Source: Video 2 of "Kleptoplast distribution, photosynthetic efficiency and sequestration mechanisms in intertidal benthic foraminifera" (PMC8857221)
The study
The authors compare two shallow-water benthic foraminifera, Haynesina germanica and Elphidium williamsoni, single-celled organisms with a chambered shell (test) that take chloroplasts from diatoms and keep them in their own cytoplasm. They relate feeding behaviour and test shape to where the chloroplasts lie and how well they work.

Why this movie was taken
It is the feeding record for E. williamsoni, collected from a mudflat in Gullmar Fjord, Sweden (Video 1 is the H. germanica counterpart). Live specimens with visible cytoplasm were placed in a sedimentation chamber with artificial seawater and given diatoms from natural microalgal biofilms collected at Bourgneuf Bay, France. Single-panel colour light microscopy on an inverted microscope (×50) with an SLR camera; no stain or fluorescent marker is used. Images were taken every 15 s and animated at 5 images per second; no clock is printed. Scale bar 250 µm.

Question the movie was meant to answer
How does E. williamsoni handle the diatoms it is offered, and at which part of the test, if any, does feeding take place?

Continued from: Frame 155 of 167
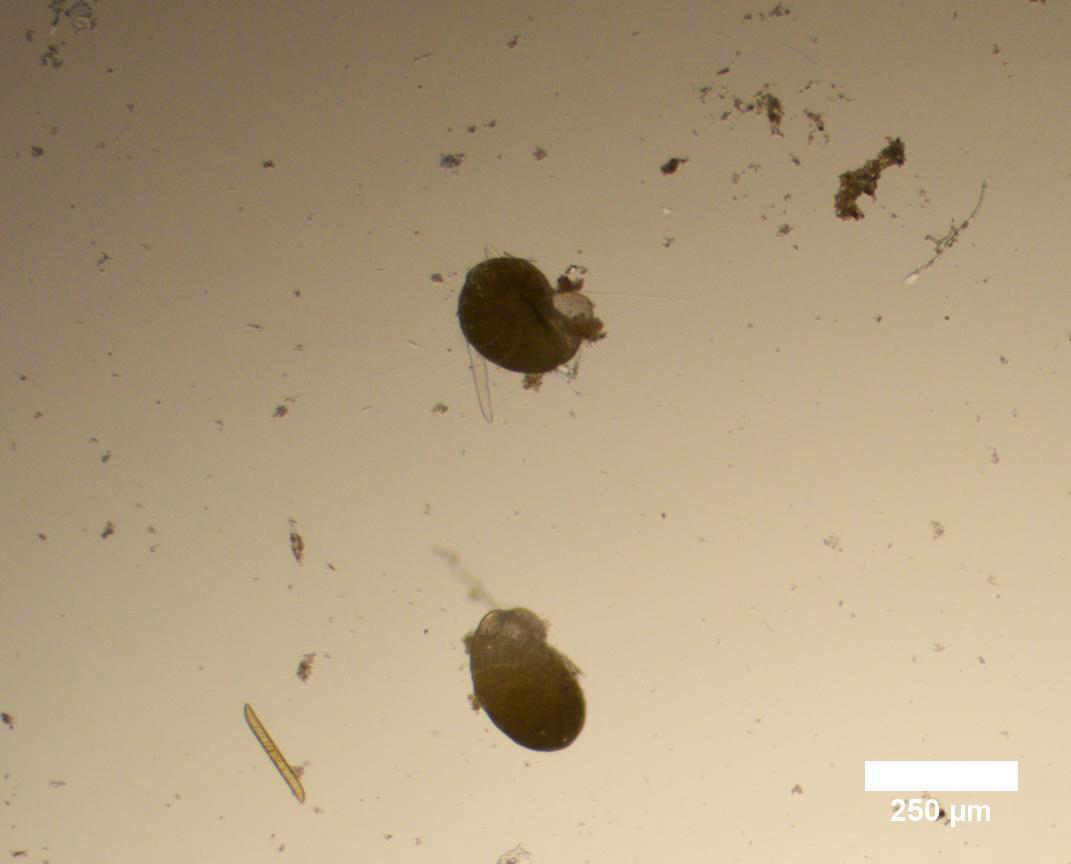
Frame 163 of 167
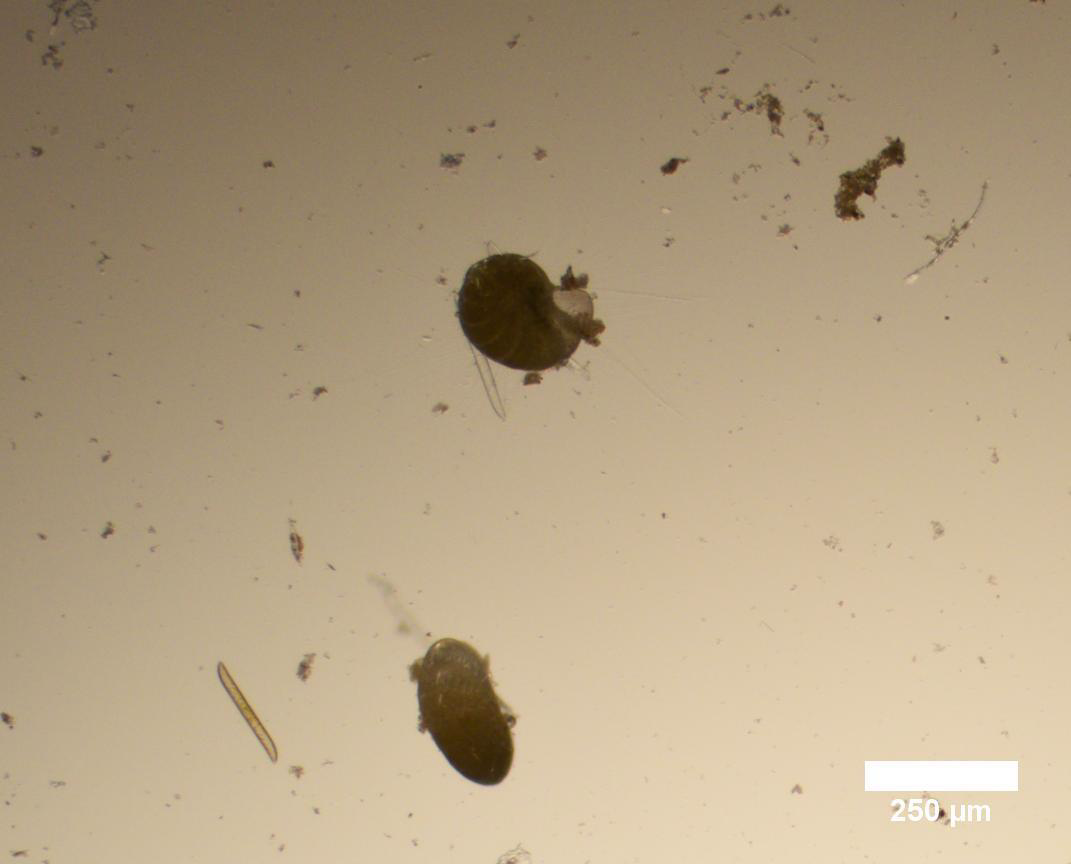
The upper cell's older diatom keeps fading. Only a short, faint piece of its dark rod remains beside the notch, and the tissue next to it, by the young chambers, looks slightly and diffusely darker. Prey contents spreading out from the frustule near the apertural region would do this. The test has turned a few degrees in place, which could blur the rod, but its outline is otherwise unchanged, so progressive emptying is the better reading; plastids cannot be followed individually.

The net is hauling in material from well beyond the test, on the side away from the young chambers. The speck suspected earlier of riding an unseen thread travels ~70 µm toward the cell, speeding up from ~0.4 to ~0.9 µm/s while neighbouring grains stay still, which makes reticulopodial transport much more likely. On the young-chamber side a second thread, ~160 µm long, becomes visible beside the first. The clear frustule swings ~10° and stays empty-looking.

The lower cell crawls ~110 µm in two minutes, accelerating from ~0.6 to ~1.5 µm/s as its test tips and narrows. It now moves partly sideways, towing its strand, and nears the distant diatom, but no contact or prey sensing is shown.

That diatom glides ~90 µm lengthwise within a minute, most of it in 30 s, leaving a debris grain behind, then nearly stops.

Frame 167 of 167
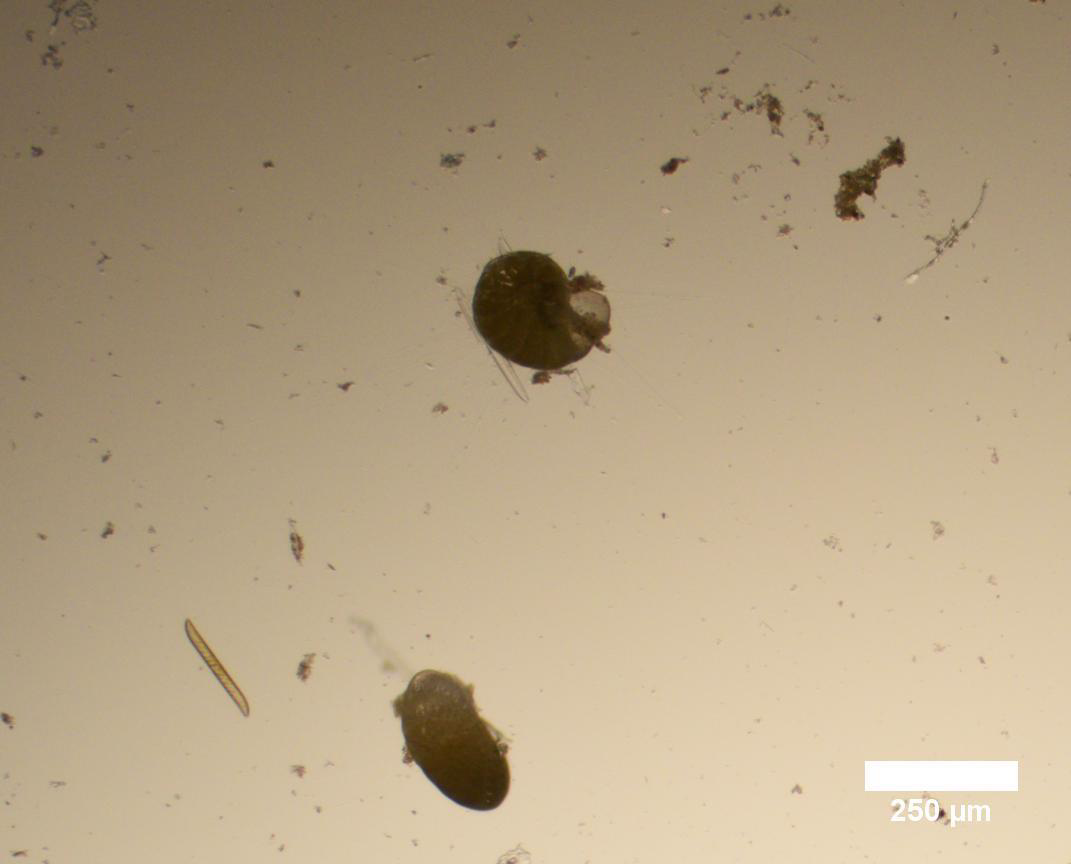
The upper cell ends with both of its frustules largely emptied. In the last 30 s the test moves ~25 µm toward its young-chamber side, while the clear frustule swings ~10° and its hidden end emerges along the opposite margin. The two clear ends now line up ~215 µm apart, close to the captured prey's original ~210 µm. Only a middle section against the test is obscured, and no dark rod shows there, so this diatom has lost most of its contents while keeping its length. The older diatom's rod has dissolved into a faint, diffuse dark patch beside the notch, at about half its earlier contrast or less. Some of that last drop may come from the test's movement, and no plastid is seen entering. The net keeps reeling in the distant speck, ~40 µm in 60 s, while its threads look fainter.

The lower cell crawls ~50 µm, still towing its strand, and takes no prey. The distant diatom stays still for 45 s, then glides ~90 µm lengthwise away in 15 s, at least 6 µm/s; escape from the cell cannot be inferred.

Overall, one prey was emptied along margins away from the young chambers, and a second faded later with its inner end at the apertural notch. Handling is therefore not confined to one face, and the site of plastid entry remains unseen.

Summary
*Elphidium williamsoni* feeds and crawls with reticulopodia, which bind particles, transport them along their surface and haul the heavy test over the glass. In the first 5 min both cells gather loose debris. From about 5 to 10 min the upper cell crawls at roughly 1 µm/s along threads that partly converge on a pigmented diatom, touching it at about 9:45. Reticulopodia probably swing the diatom against the test. The cell then pulls itself across the nearly stationary prey, fastest around 17 min. The prey's pigment draws in from both ends, from almost the whole ~210 µm frustule to a ~80 µm middle rod by 17 min; that rod shrinks and is gone by about 23 min, leaving a clear, unbroken outline that is mostly exposed by 30:45. The cell also retains an older diatom with green contents on the outside of its test. This stays filled for over 30 min, then fades from about 36 min to the end, while the cell is almost still and its threads keep transporting particles. The lower cell creeps, gathers debris and crawls faster after 35 min, but takes no diatom.

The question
Largely answered for one cell. It gathers a diatom with reticulopodia, draws it against the test and hauls and rolls over it, and the prey loses its contents outside the shell without being swallowed whole. Contact, handling and emptying of this diatom occur along margins away from the pale young chambers (frames 40-97), and the empty frustule lies there at the end. This favours feeding on the dorsal side, opposite the aperture, which in this species is a row of openings along the base of the last chamber (PMC4936703). However, the older diatom's rod reaches the apertural notch and fades there (frames 144-167), with a slight turn of the test as a possible contributor. Holding is therefore not confined to one side. Neither frustule opening nor plastid entry is visible, and only one cell feeds.

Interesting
1. The captured frustule empties within about 13 min of contact yet keeps its length, with both ends apparently intact, and its pigment retreats from both ends toward the middle before vanishing. Its contents may leave through separated valves or girdle bands near mid-length rather than a break. Confidence is high for emptying and low for the route. High-magnification side views, plastid autofluorescence and electron microscopy of discarded frustules could test this.

2. The two prey empty on different schedules: the fresh one within minutes, the older green one only after being held for over half an hour. Fucoxanthin-protein complexes may break down in a diatom held before its plastids are taken up, although a different prey species, lighting or prior damage could explain it. Confidence is low. Single-cell microspectroscopy of one diatom before and during handling would help.

3. The test repeatedly rolls and slides across prey held at the glass, and the prey's contents withdraw during one such crossing. This could help to open or empty the frustule, or simply be locomotion over an anchored object. *Haynesina germanica* is reported to crack diatoms with the aid of apertural teeth (PMC3866275), whereas *E. williamsoni* is described with relatively sparse tubercles (PMC4936703), so it may open prey differently. The movement is clear; its function is a guess. Comparing live diatoms with empty frustules or glass rods, and tests with ornamentation abraded, would separate these.

